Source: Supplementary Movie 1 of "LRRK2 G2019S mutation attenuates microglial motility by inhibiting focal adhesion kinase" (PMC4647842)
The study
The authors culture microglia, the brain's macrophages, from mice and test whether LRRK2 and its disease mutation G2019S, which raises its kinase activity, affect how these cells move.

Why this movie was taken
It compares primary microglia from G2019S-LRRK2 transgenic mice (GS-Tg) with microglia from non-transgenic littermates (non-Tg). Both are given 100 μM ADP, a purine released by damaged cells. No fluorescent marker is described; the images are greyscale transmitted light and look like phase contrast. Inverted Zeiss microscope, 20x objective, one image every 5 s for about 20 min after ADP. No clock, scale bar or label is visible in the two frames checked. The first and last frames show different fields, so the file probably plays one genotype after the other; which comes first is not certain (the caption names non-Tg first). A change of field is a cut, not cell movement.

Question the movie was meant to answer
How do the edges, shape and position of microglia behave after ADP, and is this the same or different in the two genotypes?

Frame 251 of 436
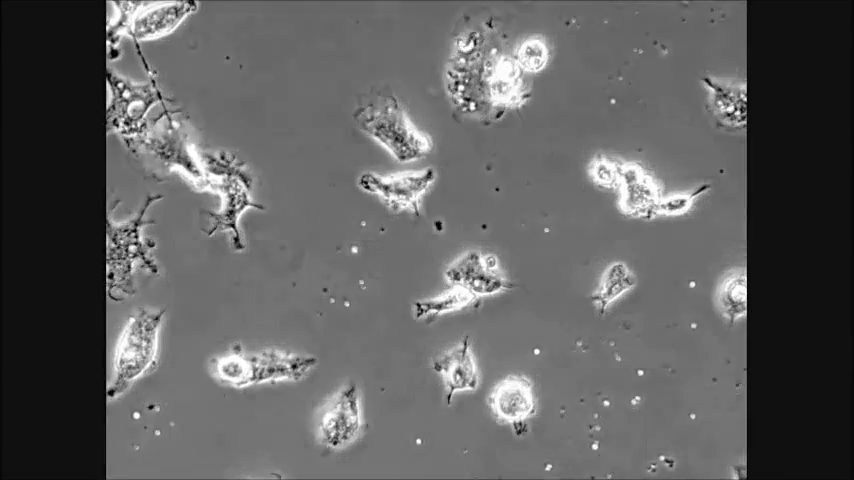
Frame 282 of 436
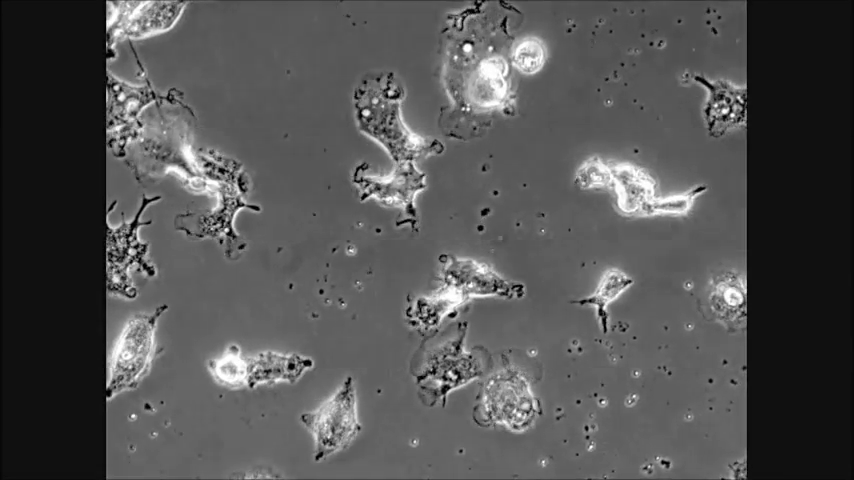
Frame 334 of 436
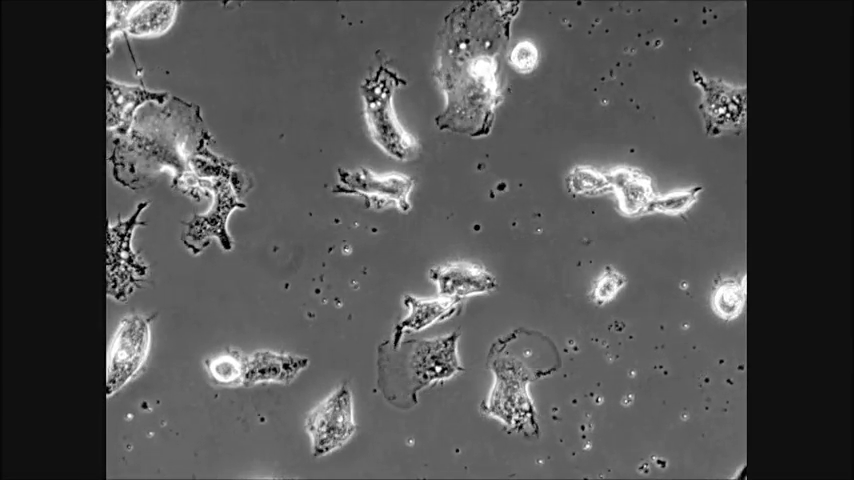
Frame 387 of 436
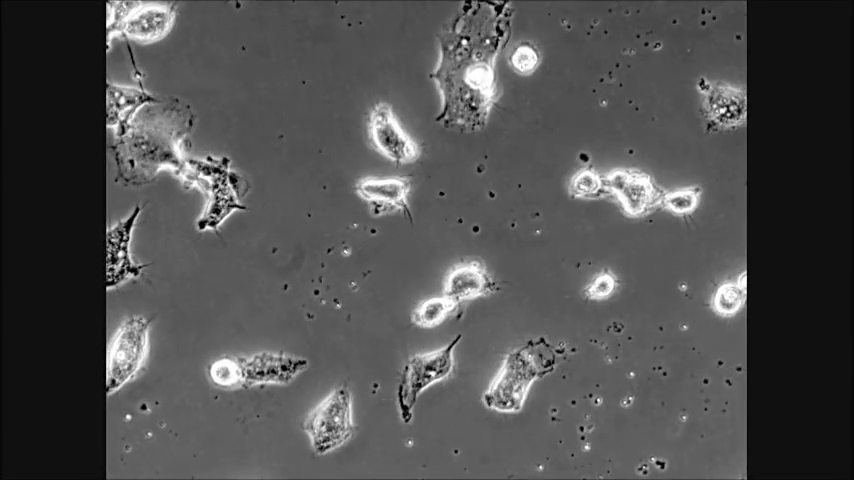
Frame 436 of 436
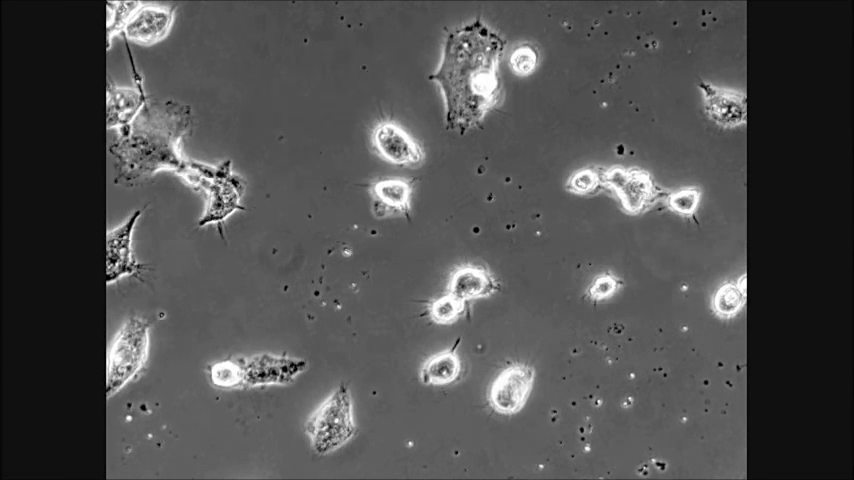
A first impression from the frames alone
G2019S microglia spread after the presumed ADP addition, then fold up their fronts and round while fine fibres stay stuck to the substrate. Seen: cells that ruffled or carried broad sheets at 282-334 become compact and haloed by 387-436, trailing straight fibres, with little net travel. Several non-transgenic fans, such as the upper-right crescent present from about 108, are still broad when that recording is cut at 216. Inference: the kinase mutation may shorten front lifetime rather than block protrusion, with contraction outlasting the adhesions that support the sheet. Fibres that stay attached suggest adhesion remnants persist, so simple loss of grip is a less good fit. One field per genotype cannot separate this from stress or sampling.

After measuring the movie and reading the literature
Mutant microglia spread, then pull back and round
In one filmed field, most brain immune cells carrying a Parkinson's mutation spread after ADP and then pulled back, several of them rounding up with thin threads still stuck to the dish; the source paper already shows and measures this early withdrawal, in what look like some of the same cells.

First, what could not be tested: the paper supplies one non-transgenic field, no mutant field without ADP, and no live marker of contraction or adhesion. So the movie cannot itself establish that the mutation causes the behaviour, nor how.

What is seen is solid for one field. After the presumed ADP addition, microglia carrying G2019S spread and then withdraw: 12 of 14 usable territories end below 0.8 of their peak area. Leaving out those touching the image edge, it is 5 of 7, against 1 of 7 in the non-transgenic field. Area covered goes from 26.5% to 32.3% to 23.7% while haloes return. All 7 named cells keep fine straight fibres at the last frame, counted by eye. Debris stays sharp, so focus is not the cause.

It repeats weakly. In two other mutant fields given solvent and ADP, 4 of 9 and 1 of 4 territories withdraw, and neither field rounds up. With LRRK2 inhibitors the cells gain area.

One part of the first reader's account is not specific: cells travel little in both genotypes, 0.13 and 0.16 of a diameter.

The paper already reports the core. Its text says mutant lamellipodia 'rapidly shrunk by 10-15 min', Figure 1a appears to show the same lower cells rounding and Figure 1c plots more retraction. Mutant microglia form fewer active-FAK adhesions after ADP (Figure 7c), and a FAK inhibitor increases retraction in rat microglia.

Several of the paper's own data cut the other way. Over more than 50 cells, non-transgenic cells also return to about starting size by 15-20 minutes, so lasting fans in this movie are not the average. The inhibitor GSK did not change retraction, although GW5074 reduced it. Solvent-treated mutant cells retract far less in those figures than mutant cells do in Figure 1c. The non-transgenic field also began with more haloed cells.

The first reader's mechanism, contraction outlasting adhesion, is untested. The fibres do not argue against lost grip: retraction fibres are held by integrin without focal adhesion proteins, so they can remain when focal adhesions fail, and Figure 7c makes fewer such adhesions plausible.

Left over as undiscussed in the text I read are the fibres and 4 of 7 interior territories ending below 0.9 of starting area, in one field. Fibres are a familiar feature of withdrawing cells, and stress or sampling is not excluded. The finding is real, but it is the paper's own headline result; I score it low.

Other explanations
1) Ordinary end of the ADP response, more complete in this field. For: Supp Fig 1b, both genotypes peak at 5 min and non-Tg is near baseline by 15-20 min. Against: non-Tg here still gains area. About 20% as sole cause; probably contributes. 2) Different starting state: non-Tg begins with more haloed cells (0.31 v 0.25). Against: G2019S cells spread first and 4 of 7 interior territories end below 0.9 of start. About 25% that it inflates the contrast substantially. 3) Stress or field sampling. For: 0 of 2 other DMSO G2019S fields round as a field. Against: inhibitor fields stay spread. About 20%; no control movie. 4) Focus or display: rejected. 5) Loss of focal-adhesion grip: NOT excluded by the fibres, and favoured over the first reader's view by Fig 7c; retraction fibres are integrin-anchored without focal adhesion proteins (PMC10920918). Percentages overlap because causes can combine.

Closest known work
Nearest: PMC4647842 (source, opened): same movie, same withdrawal, quantified. Left as new: only the anchored fibres (7 of 7 cells, one field) and ending below starting area (4 of 7 interior territories); fibres are a known structure. PMC7397110 (passages opened): LRRK2, EPAC-1/Rap1 in macrophages; says FAK involvement may be indirect; no front imaging in the passages read. PMC10920918 (passages opened): retraction fibres are integrin-anchored and lack focal adhesion proteins; other cells, no LRRK2. PMC9106588 (opening of abstract only): focal adhesion loss, rounding and retraction fibres at mitosis.

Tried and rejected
Focus drift; the jumps at frames 34/35 and 250/251 as biology (likely ADP addition, inferred); low travel as a mutant trait (equal in non-Tg); exact lifetimes in minutes (repeated frames, no clock); per-cell counts in dense Supp Movie 4 (merged) and interior counts in the GSK half (0 interior territories); two misplaced kymograph lines, non-Tg lower-centre and G2019S lower pair. Literature searches gave no closer case.

